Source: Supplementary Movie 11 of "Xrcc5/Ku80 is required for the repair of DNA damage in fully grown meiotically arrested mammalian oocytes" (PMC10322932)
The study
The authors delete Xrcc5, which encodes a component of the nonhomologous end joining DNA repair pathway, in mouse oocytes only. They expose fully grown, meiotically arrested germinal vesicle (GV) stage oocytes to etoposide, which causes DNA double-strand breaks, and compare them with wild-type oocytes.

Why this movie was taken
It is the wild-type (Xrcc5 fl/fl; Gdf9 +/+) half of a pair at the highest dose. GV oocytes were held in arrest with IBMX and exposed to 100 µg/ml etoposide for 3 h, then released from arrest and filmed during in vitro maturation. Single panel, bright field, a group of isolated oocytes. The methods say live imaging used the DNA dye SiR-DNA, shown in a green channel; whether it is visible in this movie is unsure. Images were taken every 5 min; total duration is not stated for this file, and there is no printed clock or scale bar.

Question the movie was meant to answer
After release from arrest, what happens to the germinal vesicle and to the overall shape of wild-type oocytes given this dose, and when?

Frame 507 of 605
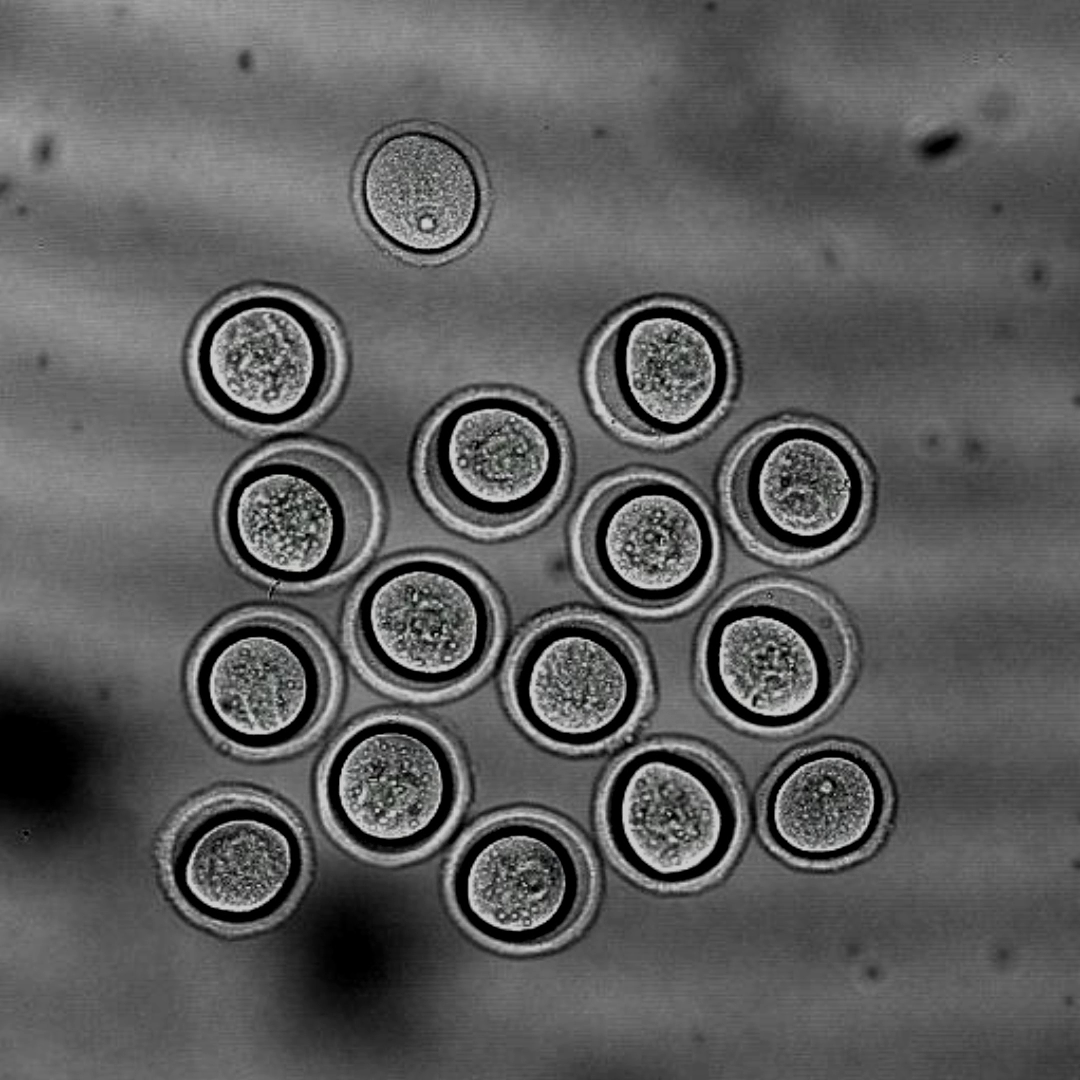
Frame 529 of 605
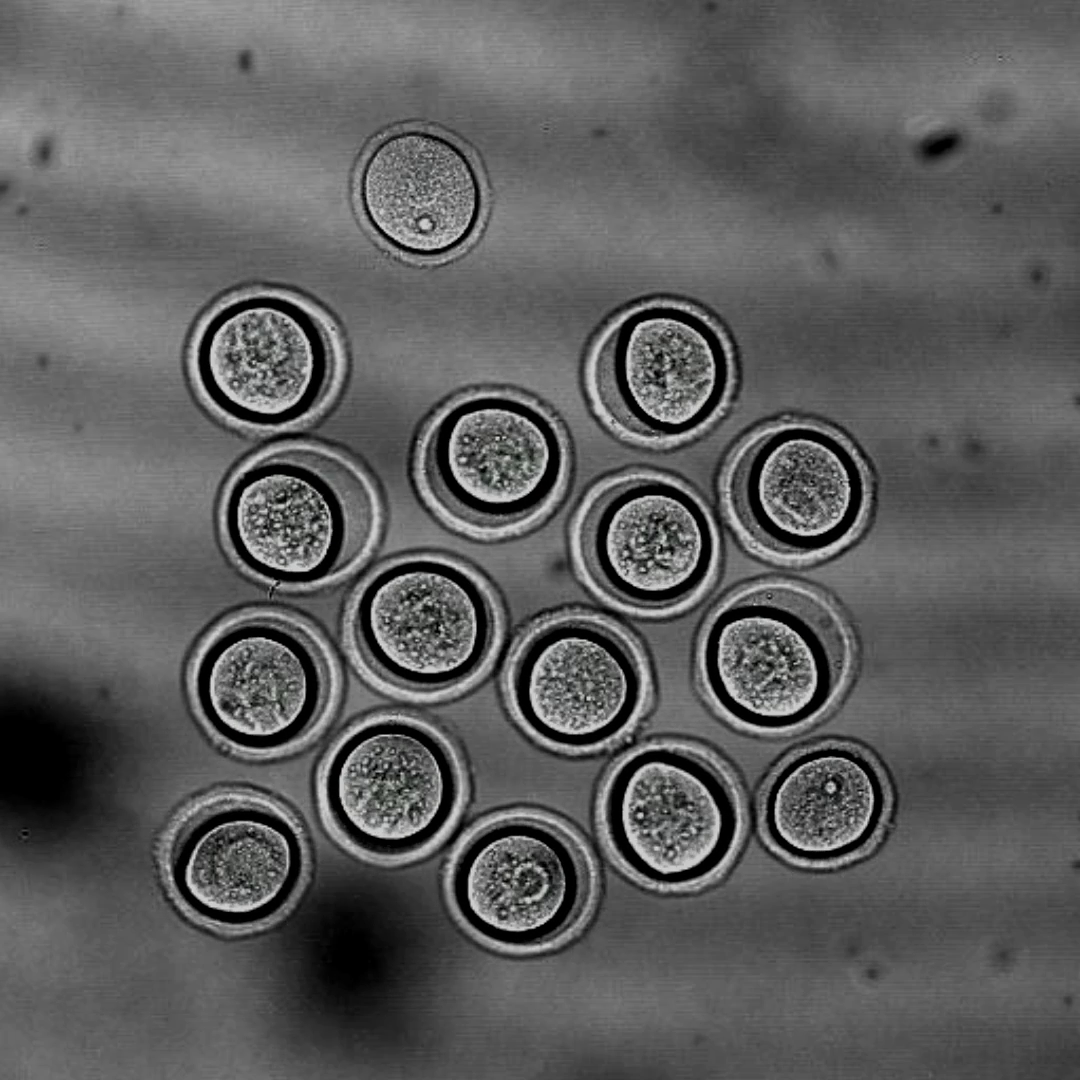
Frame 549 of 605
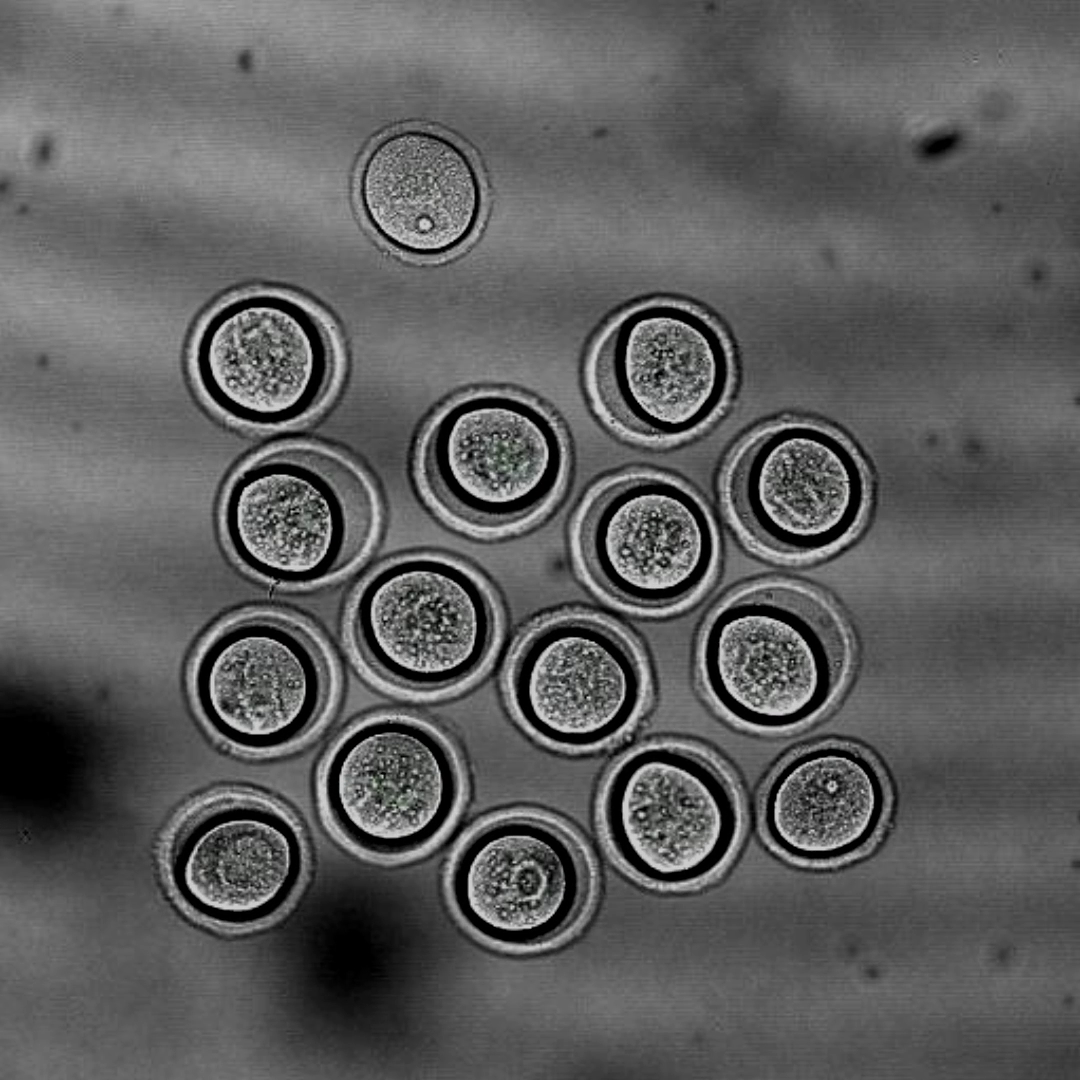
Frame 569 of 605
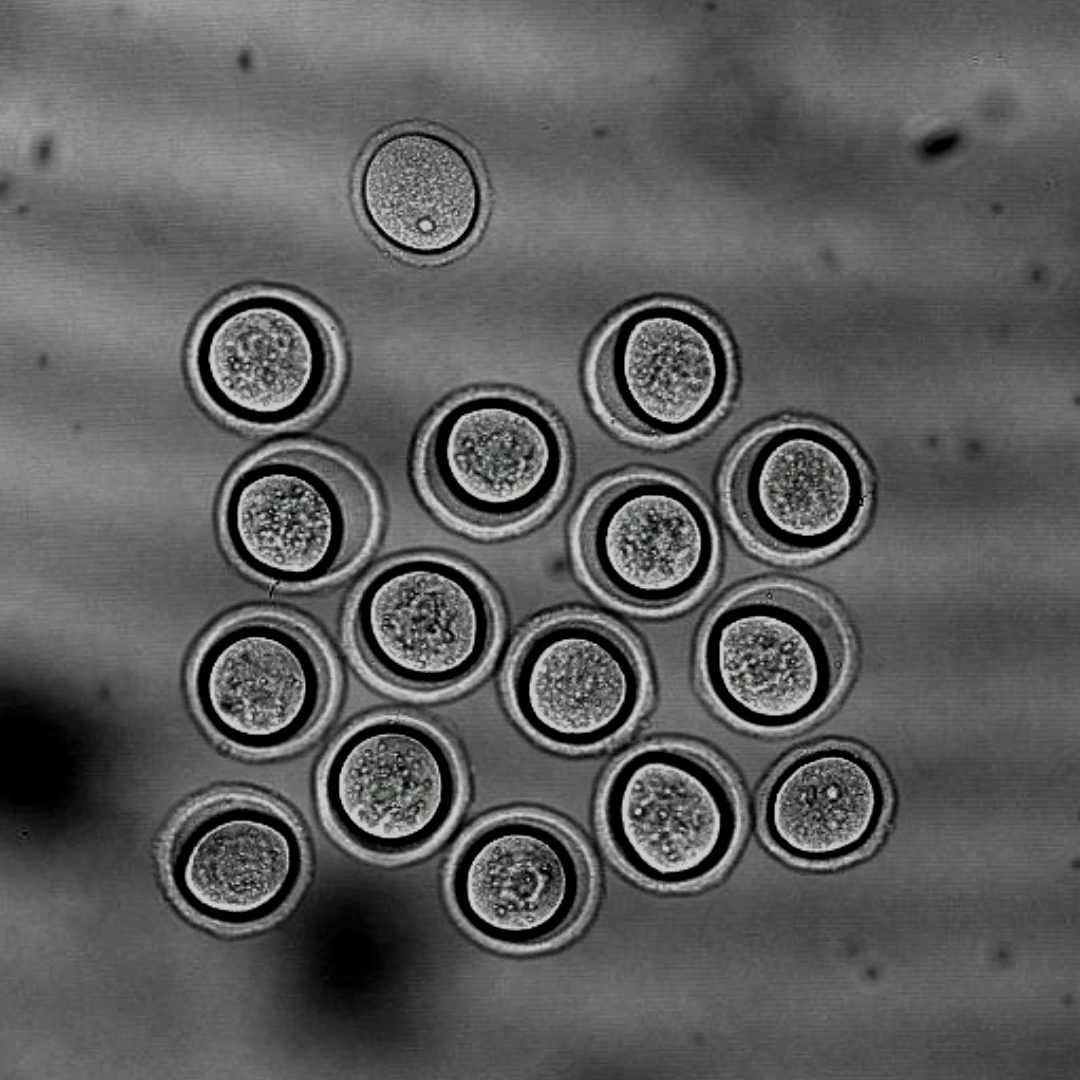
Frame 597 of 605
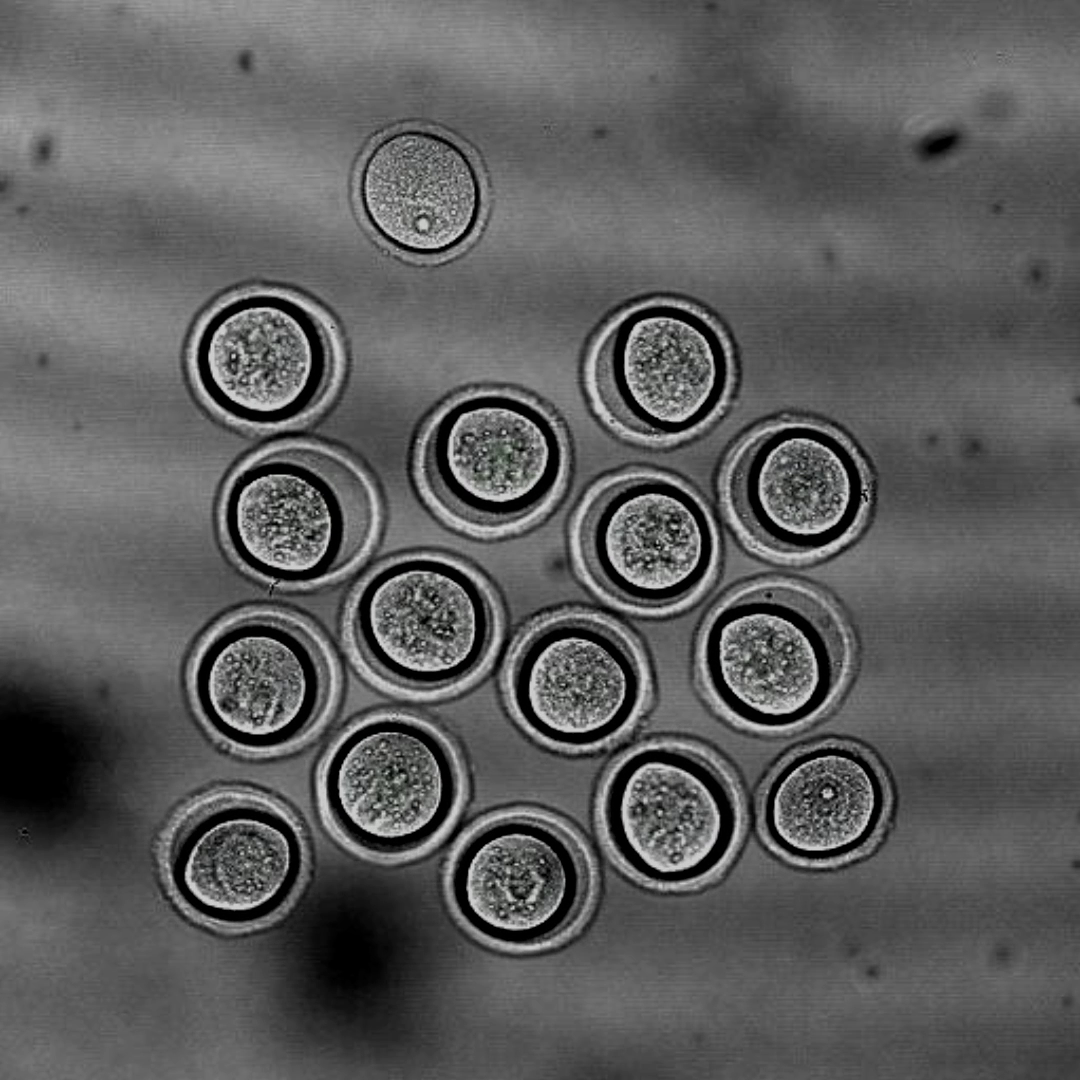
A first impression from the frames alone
A rounded granule-bounded compartment assembles late, closes, then shrinks and opens in one undivided oocyte. A dark patch gains a curved outline by about frames 507-528, becomes a nearly closed ring with granules inside at 545-549, then turns irregular and smaller by 569-597. It is crisper and smaller than the earlier central rings, appears long after them, and lies in a cell whose upper-right cytoplasm looks darker and poorer in coarse granules. Organelles around a compact chromosome mass, a vacuole or autophagic body, or an abortive nuclear envelope around chromatin are all possible. The last would be unusual if CDK1 had fallen without cytokinesis. Nothing in the frames identifies chromatin or membrane.

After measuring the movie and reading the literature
Late ring is probably the spindle's organelle coat
The ring that appears late in one DNA-damaged mouse egg cell is real, but with no DNA signal in the film it is best read as the ordinary coat of organelles around the cell-division spindle, which the paper's own DNA images show in other egg cells, and not as a new nucleus.

The decisive test is missing: this cell has no DNA, spindle or membrane marker and one focal plane. What the ring is must be inferred.

A fully grown mouse oocyte that has lost its germinal vesicle builds a meiosis I spindle. With broken DNA the spindle checkpoint holds it there, undivided. The first reader saw one such oocyte make a granule-bounded compartment late in the film and listed organelles around chromosomes, a vacuole, or an abortive nucleus.

The ring is there. The 605 frames hold 59 distinct pictures. In pictures 48-58 a crescent closes into a ring and opens to a U. A ring score peaks at 1.84; 14 other oocytes never exceed 1.48, and none of 300 shuffles of this cell's texture exceeds 1.25. One part fails: it does not shrink. Its radius goes from 16-17 to 18 pixels while it moves inward.

Persistent rings occur in 3 of 16 oocytes here and 2 of 18 in the matching Xrcc5-deleted movie. One knockout oocyte's ring tightens from 22 to 16 pixels, then opens to a U. Against my reading, rings are a minority, 0 of 11 oocytes at 10 µg/ml had one (adapted score), and late onset is seen only in this cell.

The paper's DNA images show what such a zone can be. In Supplementary Figure 2 and Figure 3C a hazy shell encloses a dark space holding chromosomes, U-shaped in one oocyte, closed in another. Movie 9 turns one such shell in 3D: long from the side, nearly round along the spindle. Wide arcs precede the ring in our cell, so an existing shell may have turned or contracted; this is untested. Wild-type oocytes given this dose had chromosomes on a spindle at 16 h, about when the ring forms if each picture is some 20 min, itself an inference.

The nearest paper opened, PMC6959240, describes vesicles and mitochondria layered round the mouse MI spindle; PMC3637269 describes an ER ring. PMC4667640 reports etoposide-induced MI arrest with normal-sized spindles. PMC11484396 disagrees about mitochondria.

A nucleus is unlikely: the edge is beaded and no stable nucleolus-sized body lies inside, though only two nucleoli could be measured. A vacuole is unlikely too. Neither is excluded.

I judge the ring an arrested spindle's ordinary organelle coat, about 80% likely. Only its late, tight form in one oocyte of 16 is new, and its cause is untested.

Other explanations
ABORTIVE NUCLEUS AFTER CHECKPOINT SLIPPAGE (about 6%). For: round, late, darker inside, no polar body; its late onset is unique (1 of 16, 0 of 18). Against: beaded, polygonal, then U-shaped edge with no smooth membrane seen; no stable nucleolus-like body (8-43 px dots against 48 and 78 px, only two nucleoli measured); similar rings occur far earlier; WT oocytes at this dose had spindles at 16 h; etoposide-treated oocytes stay Mad2-positive with little Geminin-GFP destruction (PMC4667640). Not excluded in this cell.

VACUOLE OR AUTOPHAGIC/LYSOSOMAL BODY (about 5%). For: dark interior. Against: no smooth refractile edge; vacuole-like bright bodies in cKO cell 0 look different; interior has cytoplasmic texture. Not excluded without markers.

CHANCE GRANULE ALIGNMENT OR FOCUS CHANGE (about 9%). For: single plane, contrast depends on focus. Against: 9 consecutive distinct pictures above 1.3 at one place and size; 0 of 300 shuffles reach it; neighbours do not change together. Focus may still explain why it is crisp.

FRAME DUPLICATION OR COMPRESSION. Rejected: it evolves over about 10 independent pictures. Green specks (excess at most about 12) are not usable DNA signal.

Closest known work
NEAREST: PMC6959240 (opened, passages): mouse MI spindle is surrounded by ER-like vesicles and then mitochondria (EM, DIC time-lapse, fluorescence). Same: granular shell around a central zone in MI. Differs: not DNA-damaged, marker-based, around normal spindle migration. Left as new: only that one damaged, arrested oocyte shows a small, late, transient ring in bright field; its cause is untested.
PMC3637269 (opened, passages): ER forms a dense ring round the developing MI spindle. Differs: no DNA damage.
PMC4667640 (opened, passages): etoposide 100 µg/ml causes MI arrest through the spindle checkpoint, spindle length and width unchanged at 8 h, polar bodies scored to at least 24 h. Differs: no bright-field ring.
PMC11484396 (opened, passages): disagrees in part, no clustering specifically round the MI spindle in freshly collected oocytes.
PMC4659839 (not opened; abstract in search): damage-induced SAC arrest.
PMC10322932 (source; opened).

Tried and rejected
First crops started too low and missed the ring; redone. Low-pass dark-zone segmentation locked onto the darker upper-right cytoplasm and was not used for size. Nucleolus area failed for cells 13 and 14 (bright rim picked, 994-1220 px); only cells 0 and 15 are used. Isolated high scores of single pictures (maximum 1.48) show that one picture is not enough, so persistence was required. At threshold 1.4 the cKO count falls from 2 to 1 of 18; WT stays 3 of 16. Scoring movie 5 found no persistent ring (0 of 11), against my earlier by-eye 'faint rings', which I withdraw as evidence; its cell fit was poor in several cells and it was sparsely sampled. Movie 11 has only compression-level green; frames of movies 1, 5 and 7 checked are pure grey, so DNA cannot be read there. Searches for nuclear re-formation in undivided, DNA-damaged MI oocytes gave no match in titles or abstracts.

